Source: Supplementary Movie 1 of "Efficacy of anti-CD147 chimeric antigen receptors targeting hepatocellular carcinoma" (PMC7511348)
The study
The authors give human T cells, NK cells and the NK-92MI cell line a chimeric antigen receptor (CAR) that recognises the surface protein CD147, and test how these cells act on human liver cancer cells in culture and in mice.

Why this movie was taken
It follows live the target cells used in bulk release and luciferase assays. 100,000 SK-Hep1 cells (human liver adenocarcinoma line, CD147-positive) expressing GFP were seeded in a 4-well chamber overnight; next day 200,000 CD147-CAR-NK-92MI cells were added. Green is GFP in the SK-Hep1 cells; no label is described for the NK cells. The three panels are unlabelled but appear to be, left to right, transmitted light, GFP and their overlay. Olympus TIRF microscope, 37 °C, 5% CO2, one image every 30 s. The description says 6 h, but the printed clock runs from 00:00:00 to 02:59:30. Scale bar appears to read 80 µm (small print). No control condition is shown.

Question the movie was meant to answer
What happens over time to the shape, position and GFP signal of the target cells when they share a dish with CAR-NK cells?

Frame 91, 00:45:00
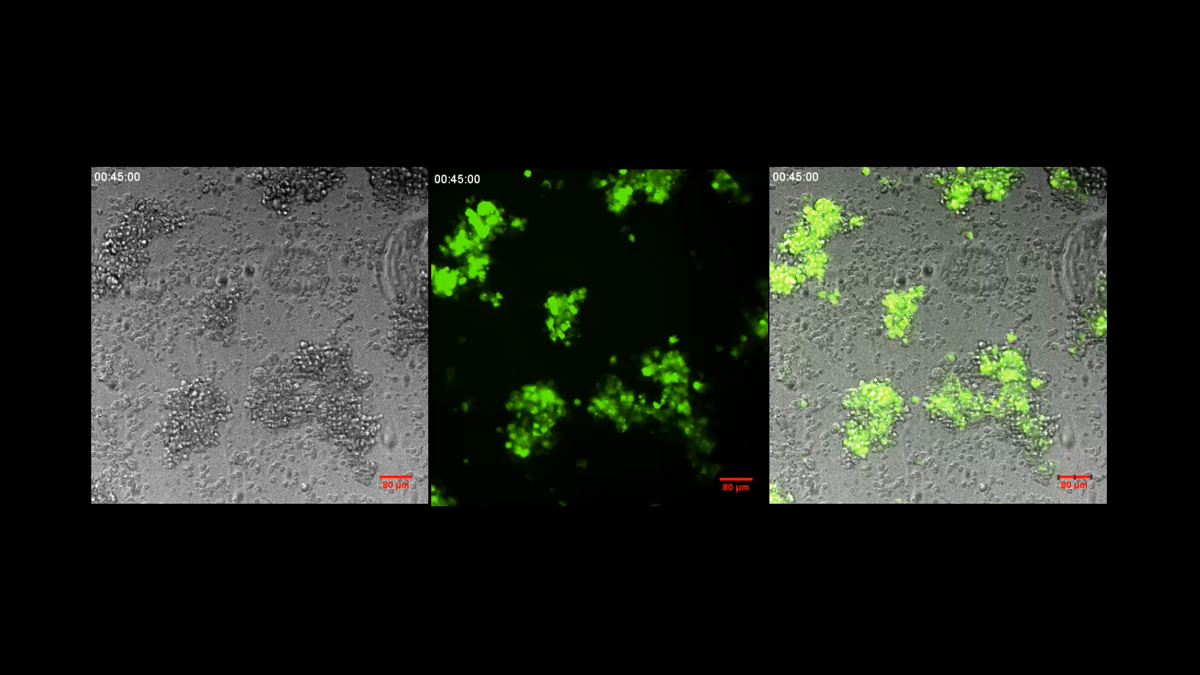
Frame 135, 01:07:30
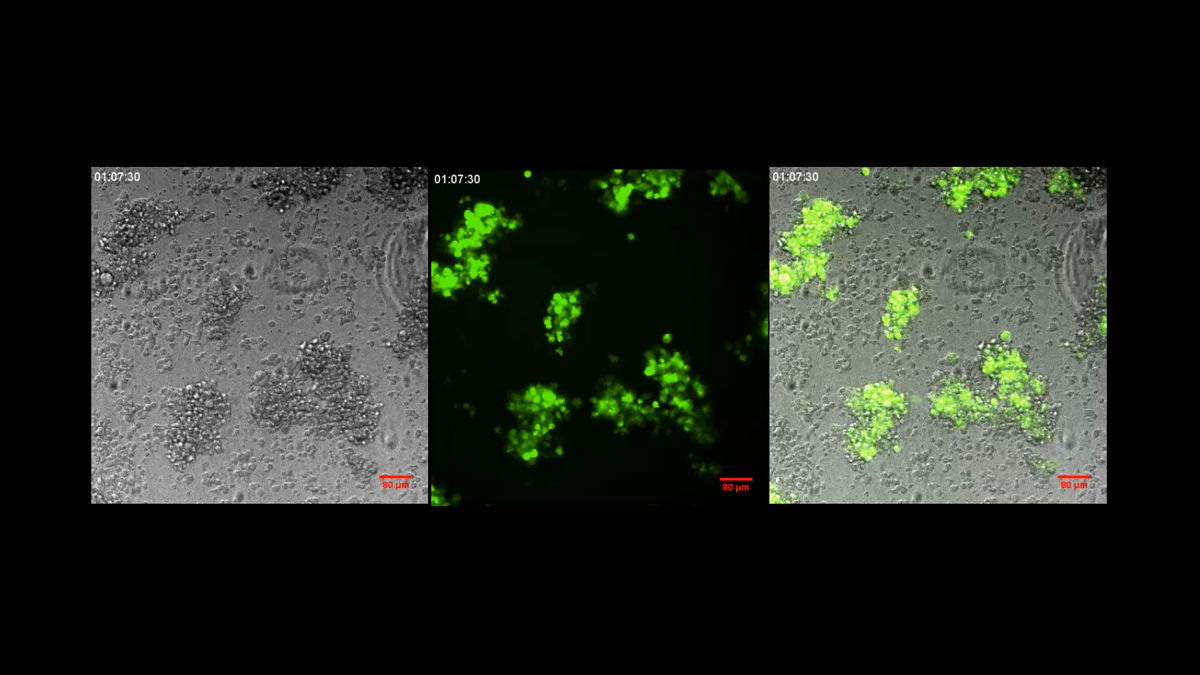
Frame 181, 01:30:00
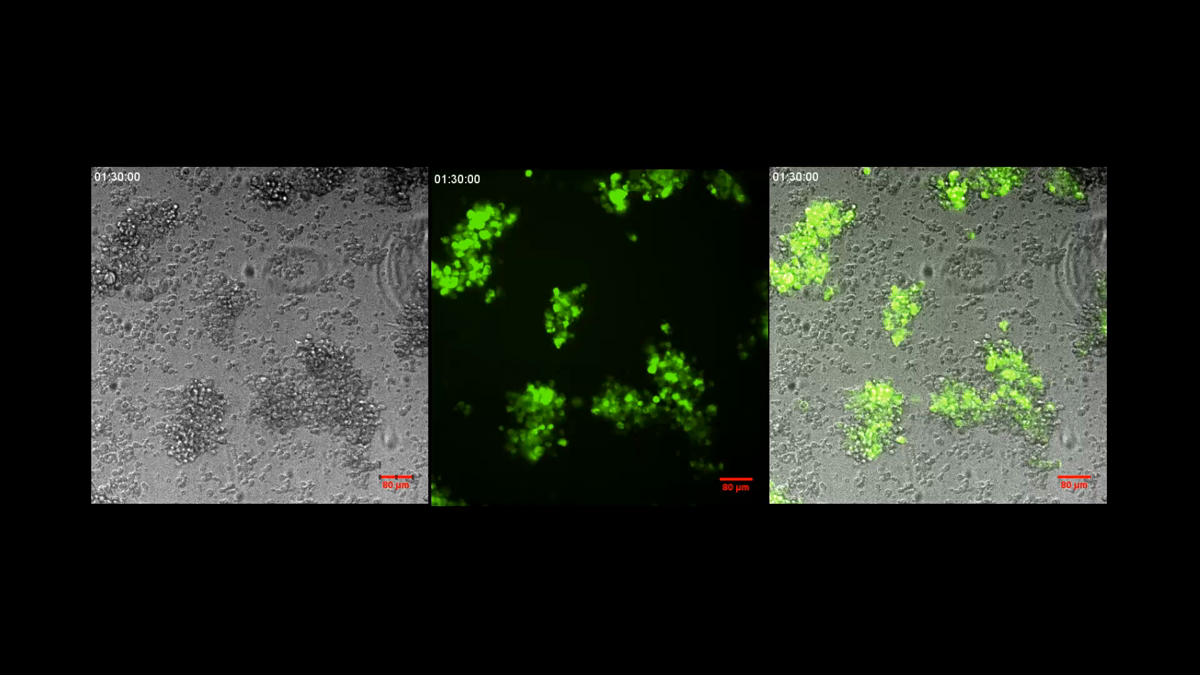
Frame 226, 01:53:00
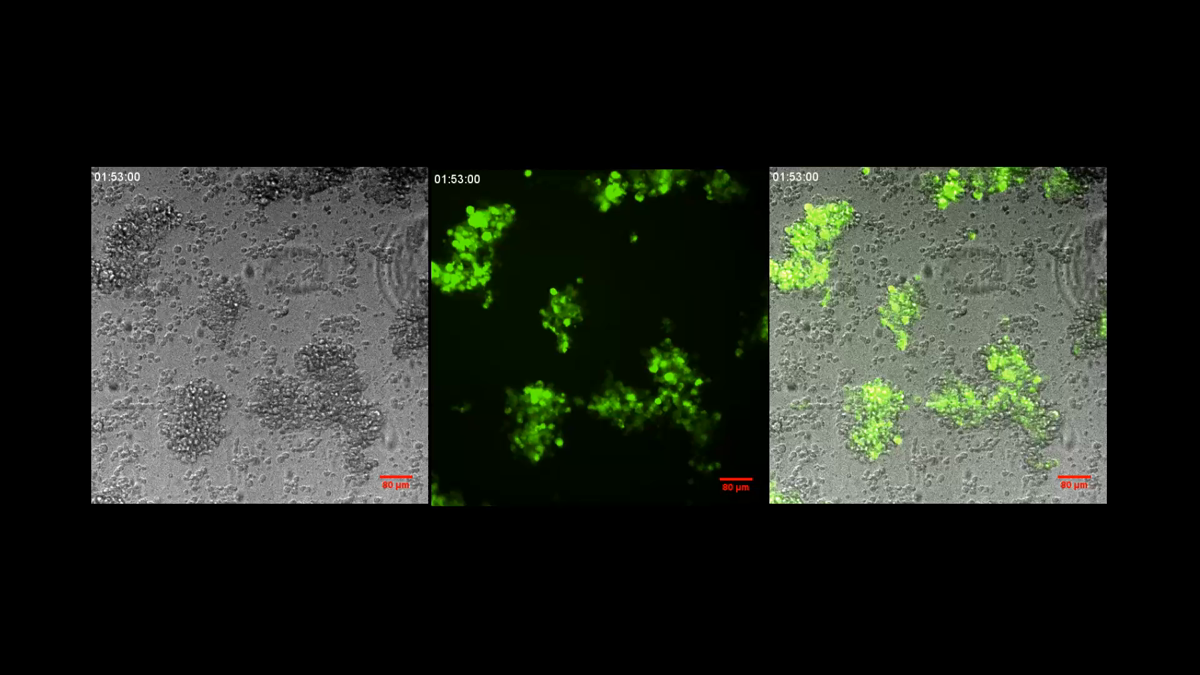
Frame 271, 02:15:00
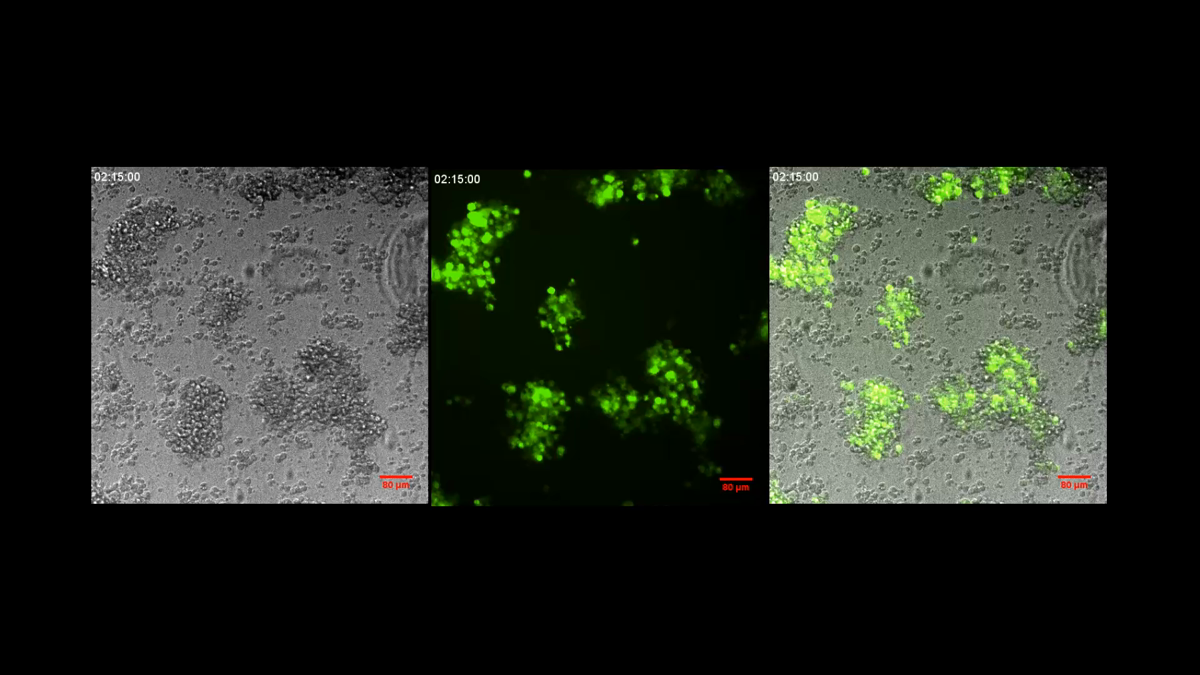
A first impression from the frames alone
A ring-like tumour cell with a GFP-free hollow stays sealed for about 45 min, then fails. The cell opens a GFP-excluding interior about 10 µm across by about 00:59:30 and keeps its total GFP. The hollow closes between about 01:11:30 and 01:23:00. The cell then gathers unlabelled neighbours and loses most GFP only from about 01:44:30. The hollow is close to the size of a lymphocyte, so an internalised NK cell is possible; lymphocytes inside tumour cells are known as cell-in-cell structures. A large vacuole, a deep invagination or an NK cell lying on top fits equally well in this single plane. Closure followed by delayed failure could mean an inner cell escaped or died.

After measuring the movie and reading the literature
Dimpled tumour cell later loses its green signal
One liver-cancer cell beside a cluster shows a dimmer patch that could be a dent, a vacuole or a cell pressed against it, changes shape, and then loses most of its green signal within about 11 minutes; nothing in this movie shows that the patch was sealed or held an immune cell.

The tests that would settle this cannot be run: there is one plane, no NK label, no membrane or vacuole dye, no death dye and no control. What follows concerns one cell of one.

The cell is real and odd. It has a bright GFP cap and a dimmer half. A pixel is about 2.5 µm, so the stated hollow is about four pixels across. Averaged over frames 119-140, the dim zone still holds about 80 counts over a background of 10. I first took that to mean the zone is not GFP-free. A forward model speaks against that argument: a sealed 10 µm cavity in a cell this size would remove only 21-35% of the light in widefield. Adding a cavity also improves the fit, from rms 5.8 to 4.75 with the cap included. A GFP-poor volume is therefore compatible with the image. Whether it is a vacuole, an unlabelled cell or a dent open to the outside is untested.

Sealing is not supported. The patch begins as an open notch at about frame 105, looks ring-like for a few frames, is shallow at 118-145, and deepens at 148-151 as the outline becomes lobed. Comparable dips appear in 22 of 68 detections of other isolated GFP blobs, though some of those are touching pairs. I lean to a dent or lobe, at about 0.5.

No inner cell was seen. Brightfield texture in the dim zone (18.1) is nearer to the cap (15.6) than to free NK-like cells (26.4), but the panels are offset by one to three pixels, so this test is weak.

The late GFP loss is the firmest part. About 80% remains from frame 106 to 210; about 77% of that goes in 11 minutes. Field focus and a reference cell are steady. It is uncommon: 3 of 74 tracked peaks fell this fast, this cell included. The cell also moves about 9 µm at frame 214 and its image spreads, so local defocus may contribute. Killing is inferred, at about 0.65. Unlabelled neighbours gather from about frame 165 by eye; a causal link between the hollow and the loss is untested.

The paper uses the movie to support killing and plots bulk data; the Supplementary Fig. 8 panels could not be opened. The nearest paper opened reports NK-induced blebbing and abrupt reporter loss. NK92 cells inside tumour cells are known, with visible inner cells. What is left as new is one unresolved cell. Interest is low.

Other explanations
1. Fluid vacuole, sealed. For: a GFP-free volume improves the fit (6.7 against 8.5; 4.75 against 5.8). Against: starts as an open notch, no vacuole outline in brightfield (3, 24). About 0.2.
2. Unlabelled cell pressed into or lying against it from outside. For: many free NK-like cells; extra brightfield texture at frames 109-117 (3, 5); fitted size 13-15 µm is near that of a lymphocyte. Against: no separate body visible at 119-140 (24). About 0.2.
3. NK cell sealed inside. For: same size fit. Against: brightfield SD in the dim zone is 18.1, cap 15.6, free NK-like cells median 26.4 and 10th percentile 19.2; no entry or exit seen (3). About 0.05; this test is weak, since panels are offset 1-3 px (15, 24).
4. Compression or registration artefact alone. Against: the two-tone shape persists over dozens of frames. About 0.05.

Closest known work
Nearest: PMC8323222 (opened). Primary human NK cells on epithelial cancer cells: large blebs, then membrane leakage and abrupt loss of a cytosolic reporter (rupture within 4-8 min in MCF7; SMMC-7721 dies differently). Same: shape change and rapid loss of cytosolic fluorescence. Differs: other cells, no CAR, labelled granules, PI, confocal. New here: only that an SK-Hep1 cell shared with CAR-NK-92MI did something similar, n = 1, without a death marker; here the irregular shape precedes loss by about 30 min, not 4-8.
PMC3824662 (opened): NK92 and other killer cells inside tumour cells, with a surrounding vacuole, seen with labels and confocal. It shows that internalisation can occur; no inner cell is visible here.
PMC9489212 (opened): T cells induce tumour cell-in-cell structures; vesicles from activated NK cells did not.
PMC5562680 (opened, passage search only): NK-92MI against MCF7; no matching passage.
PMC7247839 (not opened): liver cell-in-cell review.

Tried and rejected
- My first argument, that residual GFP rules out a GFP-free hollow: rejected by the forward model.
- Enclosed-hole detector: 0-14 counts here; the field has about 50-80 holes of 6 or more per frame, mostly gaps in clusters, so weak as a comparator.
- Isolated-blob comparison: dips are not unique to this cell; touching pairs inflate the count.
- Visual comparison of clusters: too crowded to count.
- Refractile-body search: nothing distinct, but low power.
- Bleaching, whole-field focus change and repeated frames as causes of GFP loss: rejected. Local movement out of focus: not rejected.
- CAR-NK cell-in-cell searches: no match to this case.

